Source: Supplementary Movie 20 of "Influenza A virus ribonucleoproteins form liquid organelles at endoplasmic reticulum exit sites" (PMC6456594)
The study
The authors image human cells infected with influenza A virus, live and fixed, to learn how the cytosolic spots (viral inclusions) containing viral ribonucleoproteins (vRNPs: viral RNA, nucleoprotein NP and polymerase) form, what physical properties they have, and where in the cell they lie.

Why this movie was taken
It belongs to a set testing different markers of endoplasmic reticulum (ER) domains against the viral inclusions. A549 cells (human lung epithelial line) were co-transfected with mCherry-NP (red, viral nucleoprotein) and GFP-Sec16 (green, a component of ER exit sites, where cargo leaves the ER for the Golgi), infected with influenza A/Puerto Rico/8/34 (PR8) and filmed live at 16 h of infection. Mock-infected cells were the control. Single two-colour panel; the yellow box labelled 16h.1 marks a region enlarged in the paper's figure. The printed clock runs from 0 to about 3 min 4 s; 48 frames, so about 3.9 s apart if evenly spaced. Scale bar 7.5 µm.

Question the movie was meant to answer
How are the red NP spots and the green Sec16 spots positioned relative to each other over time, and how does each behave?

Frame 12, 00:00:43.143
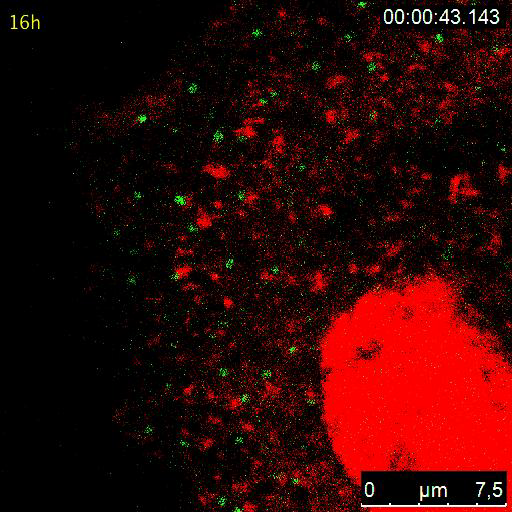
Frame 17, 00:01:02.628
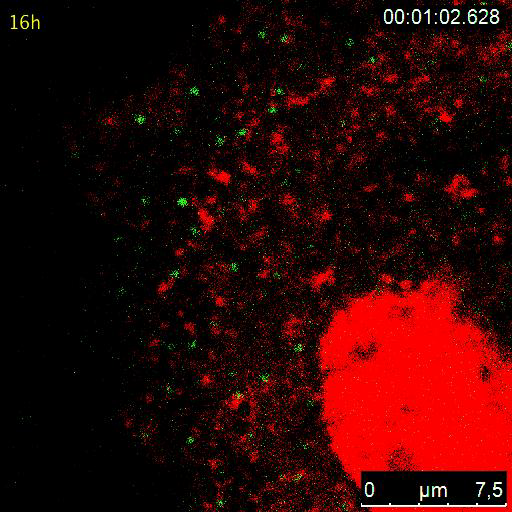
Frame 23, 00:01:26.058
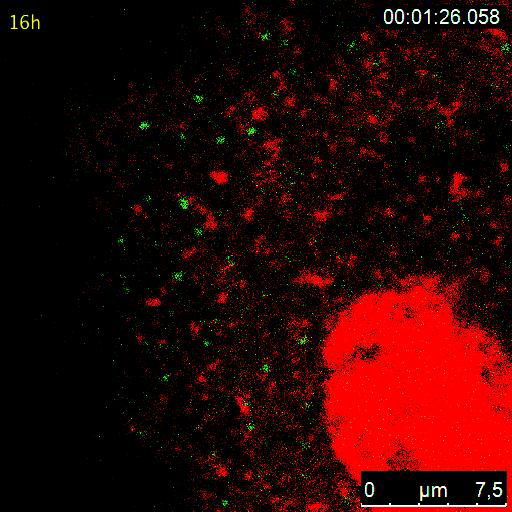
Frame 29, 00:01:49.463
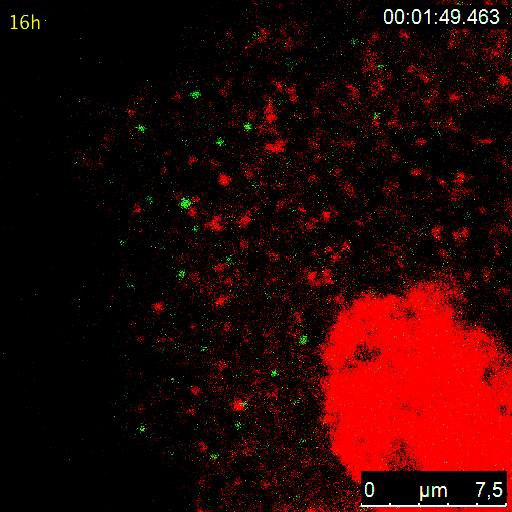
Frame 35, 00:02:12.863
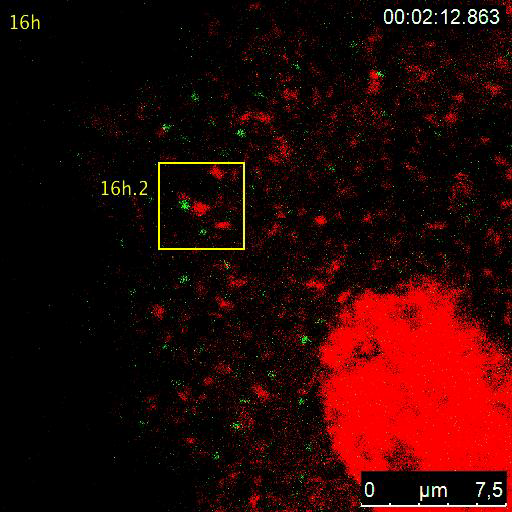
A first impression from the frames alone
Inclusions adopt arch, V and ring shapes, as if NP coats an unseen round body. Seen: one inclusion is a C-shaped arch from about 43 s, still recognisable near 1 min 10 s and partly closed by 1 min 22 s. A second makes a V or U near 1 min 34-42 s and at 2 min 40 s surrounds a dark gap about 0.6 µm wide, before breaking into beads by 2 min 44 s. Established: a free liquid drop of this size tends toward a sphere, and vRNPs associate with Rab11 membranes. Inference: a curved form held for tens of seconds suggests NP wetting or tethered to a vesicle, lipid droplet, ER loop or other organelle, so shape may report the hidden membrane rather than the material of the inclusion. Chance clustering of separate vesicles could also make a brief ring.

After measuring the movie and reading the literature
Flu inclusion arch is real; wrapping is unproven
In one infected cell, one influenza inclusion kept an arch shape for about 40 seconds (12 frames in a row), but near-closed rings lasted only one or two frames, and nothing in the movie shows that the viral protein was wrapping an unseen round body.

The tests that would decide this, a membrane marker in the gap and depth information, cannot be run on this movie. A persistence null and a late-frame null were not run. What follows concerns two sites in one cell.

Late in influenza infection, viral ribonucleoproteins gather in cytosolic inclusions thought to be liquid and to contain Rab11 vesicles. The first reader saw one as an arch and another as a V and ring, and proposed that nucleoprotein lines an unseen round body.

The arch is there. It scores as a C in 12 of 12 frames from 12 to 23, about 43-86 s, and in frames 2-4. It is not rigid: at frames 11, 15 and 22 it reads as two arms, and it fills in rather than closing. The V is two or three lobes whose number changes; it scores as a C for runs of 5 and 7 frames, but as a near-complete ring in 3 single frames, in a movie whose red signal falls by more than half.

Do such shapes need a template? Real inclusions, cut out, rotated and moved without overlap, gave rings and C shapes as often (1.5 and 5.6 per frame) as the real images (1.75 and 4.9). Chance meeting can supply brief rings. That null does not test shapes within one inclusion, is dominated by crowded early frames, and does not explain persistence: elsewhere C sites recur next frame in 40 of 227 cases. This counts against pure chance.

Is something in the gap? The raw core looks dark at frames 28 and 42, but not beside equally selected dark spots of haze; blur makes that weak. ER is not enriched inside C-shaped groups in Movies 17 and 18; in Movie 18 it is lower inside than on the rim, which leaves room for a body. Movie 3 shows an arch for one frame. No body is shown; none is excluded.

The best account, about 65%, is clusters of separate or partly fused inclusions that bend and merge, the arch relaxing slowly or lightly tethered. Wetting of a hidden organelle is 15-20%.

What I read of the paper does not mention these shapes; Fig. 5d enlarges other places. It reports deformation and fusion, bent merging forms, a broad roundness spread and nucleoprotein on vesicles. Others place vRNPs on coated vesicles, inclusions round double membranes, and vRNPs on membranes up to 1.2 um. What would be new, live evidence that membranes set inclusion shape, is not given here.

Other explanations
(1) NP wets or is tethered round a hidden round organelle (about 15-20%; inference). For: the two long runs; vRNPs coat vesicles by electron microscopy, and HA-containing membranes that carry vRNPs reach about 1.2 um. Against: no overall excess of rings, gaps not darker than dark spots of haze, changing gap, hole fills in. Decisive test, a membrane or lipid marker in the gap, cannot be run on this movie. (2) ER loop in the gap. ER at centre v rim of C-shaped groups: Movie 17, 66.9 v 64.2, local mean 68.2 (274 sites, 54% centre lower); Movie 18, 28.5 v 35.7, local mean 32.1, bright arc 38.2 (33 sites, 76% centre lower, overlay box not fully removed). No ER enrichment in gaps; the Movie 18 result instead leans towards NP lying on ER beside an ER-poor gap, which counts somewhat for a rival with ER or a body shaping the group. Different cells, 12 h. (3) Bodies at different depths (about 5-10%): single plane, cannot be tested. (4) Noise or display: rejected for the arch (12 frames in a row), possible for single-frame rings late in a dim movie. (5) Slow relaxation of a viscous inclusion: part of the preferred account, not separable here.

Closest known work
Nearest: the source paper PMC6456594 (opened): same inclusions, NP on vesicles, deformable and bent inclusions; what is left is one arch held for 12 frames, not described there. PMC12550032 (opened, passages): cryo-ET, vRNPs cluster on HA-containing membranes 60-1220 nm across, sometimes condensate-like; a body of the right size, but not live and no ring claimed in what I read. PMC5680169 (opened, passages): vRNPs coat irregularly coated vesicles and modified ER in electron microscopy, mostly below 200 nm. PMC10695400 (opened, passages): tomography, single-membrane vesicles clustered round a double-membrane structure inside inclusions. PMC10154025 (opened, passages): circularity, roundness and coalescence of live inclusions; drug-hardened ones lose roundness. PMC10203268 (not opened, abstract only): condensates wetting artificial vesicles.

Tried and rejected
First nulls split inclusions into small spots and gave MORE rings and C shapes than real; set aside as biased, because splitting smooth clumps makes holes, and a check also let in nuclear-edge signal. Whole-inclusion null without overlap: no excess; with overlap allowed, rings 1.9 and C shapes 8.8, again no excess. A check null failed (overlay flag caught every frame); a check returned nothing and was redone as a check. Gap darker than haze: raw profile yes at frames 28 and 42, not against matched minima. ER filling the gap: not found. Movie 3 arch as a repeat: one frame only. Not run: a null restricted to late frames, a null for persistence, and persistence in other movies.

